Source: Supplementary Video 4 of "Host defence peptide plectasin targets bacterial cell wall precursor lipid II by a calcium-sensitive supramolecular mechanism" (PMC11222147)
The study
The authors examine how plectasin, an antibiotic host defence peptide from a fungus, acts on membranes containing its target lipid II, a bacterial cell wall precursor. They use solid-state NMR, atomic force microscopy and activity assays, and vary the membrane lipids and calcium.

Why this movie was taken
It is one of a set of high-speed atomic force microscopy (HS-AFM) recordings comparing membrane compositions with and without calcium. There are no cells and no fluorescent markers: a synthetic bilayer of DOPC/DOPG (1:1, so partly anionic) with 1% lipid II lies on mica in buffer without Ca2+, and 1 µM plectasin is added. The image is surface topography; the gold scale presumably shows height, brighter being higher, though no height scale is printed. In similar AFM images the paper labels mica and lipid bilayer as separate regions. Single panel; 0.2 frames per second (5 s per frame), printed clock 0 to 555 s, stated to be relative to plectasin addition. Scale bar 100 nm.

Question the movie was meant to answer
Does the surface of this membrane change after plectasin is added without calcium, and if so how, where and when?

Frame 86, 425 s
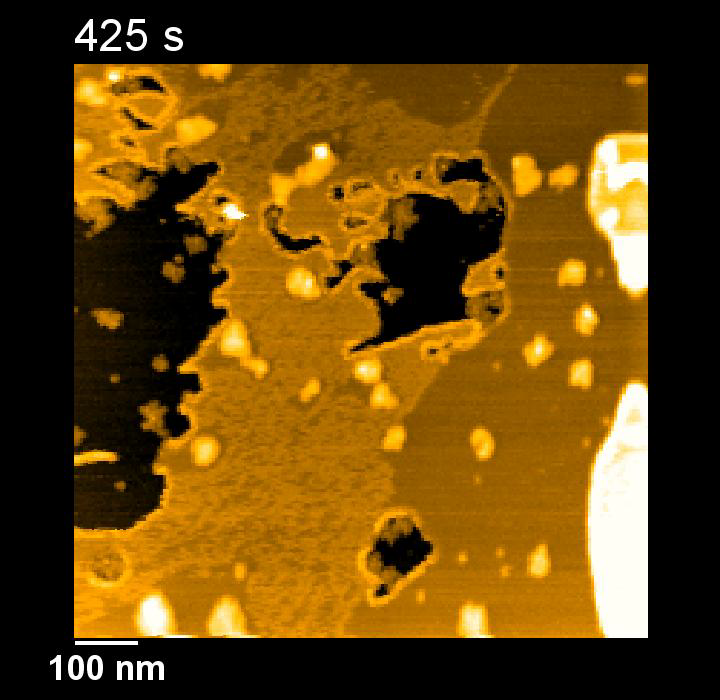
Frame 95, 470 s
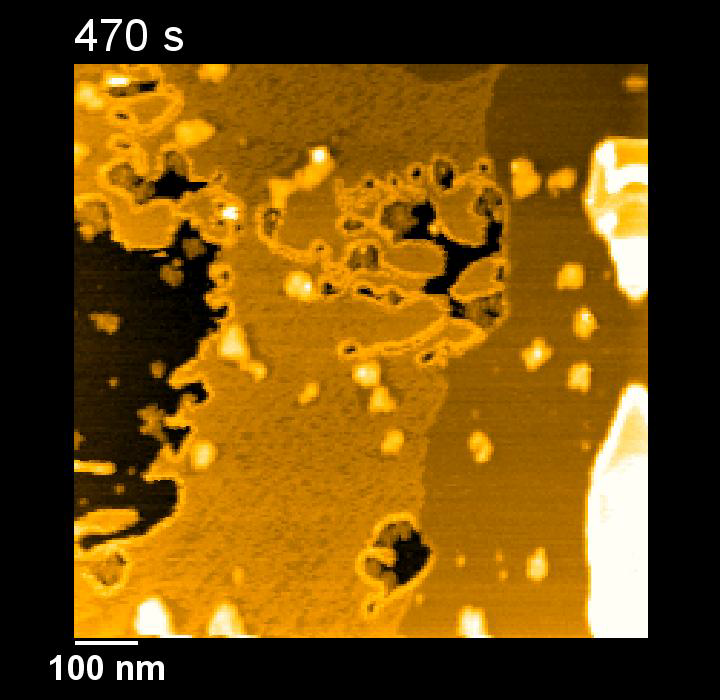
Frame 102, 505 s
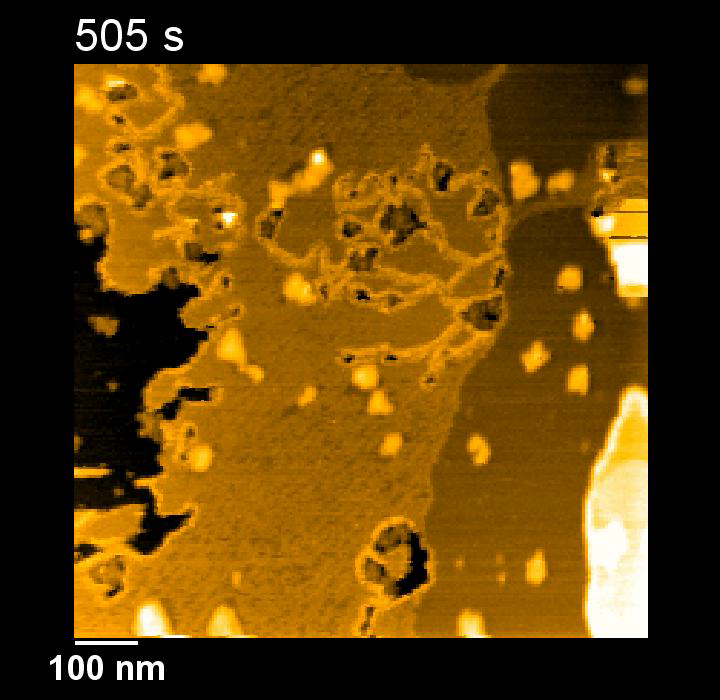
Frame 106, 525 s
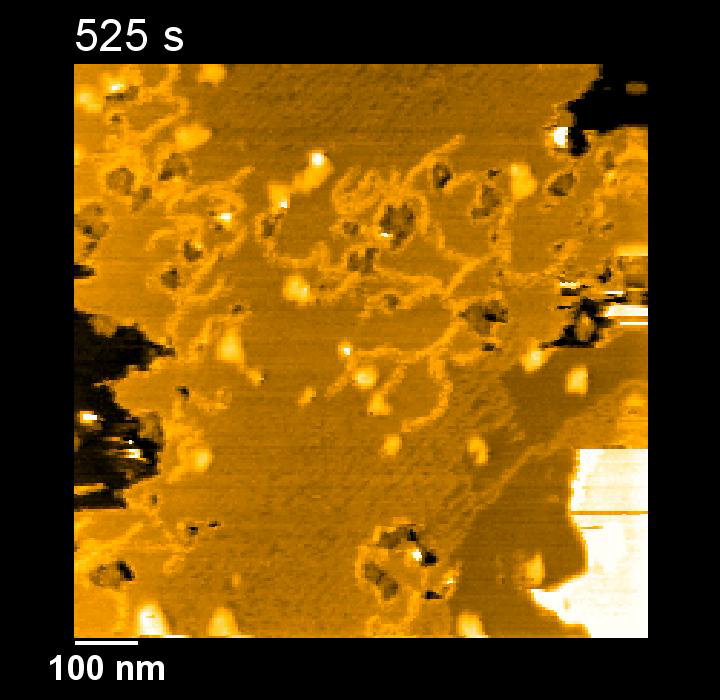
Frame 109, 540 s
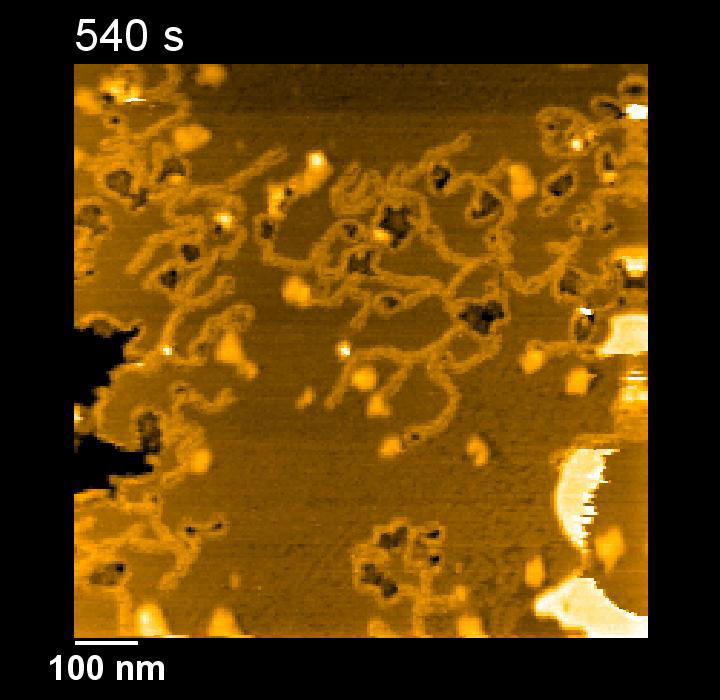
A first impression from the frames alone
Raised coverage looks too complete for a membrane with only 1% lipid II. Frames: by 540-555 s no low bilayer is recognisable and the mesh gaps have become too fine to see. Established knowledge: at one lipid II per hundred lipids, with a lipid area of about 0.7 nm2, there is roughly one lipid II per 70 nm2 of leaflet, far more area than one small peptide covers. Inference: the raised phase must contain much more than close-packed 1:1 complexes. Options are peptide bound to DOPG, a lattice with lipid-filled gaps below tip resolution, thickened or ordered lipid, or lipid II gathered from outside the field. It may be a membrane-wide phase change triggered by few complexes.

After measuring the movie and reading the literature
Antibiotic carpet outgrows its sparse target lipid
In one movie without calcium, and one with it, the antibiotic plectasin raises almost all the membrane in view although one-to-one complexes with the nominal 1% target lipid should tile only about 4–18% of it; whether the rest is extra peptide or gaps too small for the AFM tip was not tested.

What is untested comes first. Nobody here counted bound peptide, varied lipid II or resolved the lattice, and these files cannot do so. The mechanism is therefore inference.

What is seen is solid in one movie. Plectasin binds lipid II, nominally one lipid in a hundred. In a fixed crop of the no-calcium movie, unconverted bilayer was 29% at 520 s, 15% at 525 s, 3% at 530 s and under 1% from 540 s. It did not fade: the levels were well separated in five frames up to 520 s, and raw frames show stripes invading and filling the last low patch. Bare mica fell from about 20% to 1%, with a rebound near 505 s.

Near-completion was seen in 2 of 5 time courses, both DOPC/DOPG: this one and Video 5 with calcium (0.4% of field left). It was not reached in the zoomed Video 6 or in two DOPC movies. Two still series without lipid II show no sheet.

The mismatch holds if the nominal lipid II content is right. Dense equimolar complexes would cover about 4–18% (footprint assumed). The source reports an equimolar complex and, separately, full coverage; I found no passage reconciling them.

Import of lipid II is disfavoured, not excluded. Video 5 shows one nearly isolated patch that grows while converting (the size of growth depends on the threshold), and its edges leave the field. Lipid thickening is unlikely for a ~2 nm step. Anionic lipid alone is not enough.

Two readings remain. One is a lipid II-seeded, peptide-rich carpet whose members mostly lack their own lipid II (about 45%). Few visible gaps in Video 6 (0–9%), ample peptide and the flat calcium carpet favour it. The need for lipid II and H16, partial coverage in DOPC and residual dark texture count against it or are neutral. The other is an open or mobile 1:1 lattice bridged by the tip (about 30%): a 5–10 nm tip would sink only 0.2–1 nm into 4–6 nm gaps, and main pixels are about 4.6 nm.

The first reader was right that close-packed 1:1 complexes cannot fill the area, but extra peptide is not shown. Nearest work is the source itself; teixobactin sheets and the NZ2114 paper lack the area balance in the passages read. Only that balance is new.

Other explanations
1. Open 1:1 lattice or mobile complexes bridged by tip and scan averaging (about 30%). For: mean spacing 5.7–8.5 nm; a 5–10 nm tip sinks only 0.2–1.0 nm into 4–6 nm gaps; main pixels are ~4.6 nm; the no-Ca surface is rough by about ±0.5 nm; dark texture persists. Tip radius is unknown. Against: NMR shows peptide–peptide contact; visible gaps close with time; the +Ca carpet is flat.
2. Lipid II gathered from outside or enriched in the bilayer (about 12%). For: lipid II diffuses; material fills holes; deposition could enrich it. Against: Video 5 (1 movie) is a nearly isolated disc whose non-mica area rises from 0.72 to 0.84 of the field while low area falls to 0.4%. Its edges leave the field, so import is not excluded.
3. Lipid thickening triggered by few complexes (about 8%). For: PG tail mobility changes. Against: ~2 nm is large for dioleoyl lipid; DPH anisotropy fell in cells.
4. Nonspecific binding to DOPG alone (about 3%). Against: no sheet without lipid II over 674 s.
5. Display artefact (about 2%). Against: checks.

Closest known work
Nearest: PMC11222147 (source, opened). It reports full coverage and an equimolar complex; what is left as new is only putting the two together as an area balance.
PMC13139365 (NZ2114, opened by passages): same membrane, 1% lipid II; plectasin forms large carpets at low and high Ca2+; 1:1 assumed in affinity fits; no area balance in the passages read.
PMC9365693 (teixobactin, opened by passages): 1% lipid II; fibrils merge into sheets said to concentrate lipid II, then thin the membrane; no field-wide coverage argument found.
PMC9174238 (plectasin variant PPI42, opened by passages): fibrils without lipid II in solution at high concentration, pH 5–5.5; the authors place the lipid II site in the protofilament centre.
PMC7725780 (daptomycin HS-AFM): search hit only, not opened.

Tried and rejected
Whole-field two-level fit: failed; it gave raised fractions falling from 72% to 38%, opposite to the visible front, because background curvature entered the classes. Watershed fractions: rough; raised/(raised+low) went from 59% at 395 s to 80% at 515 s with a dip to 60% at 445 s. Gap statistics in a check: reference boxes contaminated by particles. Video 5 low/raised split before 308 s and Video 1 watershed: unreliable from scan bands and drift. A separate membrane threshold for Video 5 gave a smaller area rise (0.71 to 0.77 of a different crop), so the growth of that patch is sure in direction only. Absolute height in main: impossible. Loss of contrast: rejected. Peptide shortage: rejected by estimate. Searches for a stoichiometry or coverage balance found none.

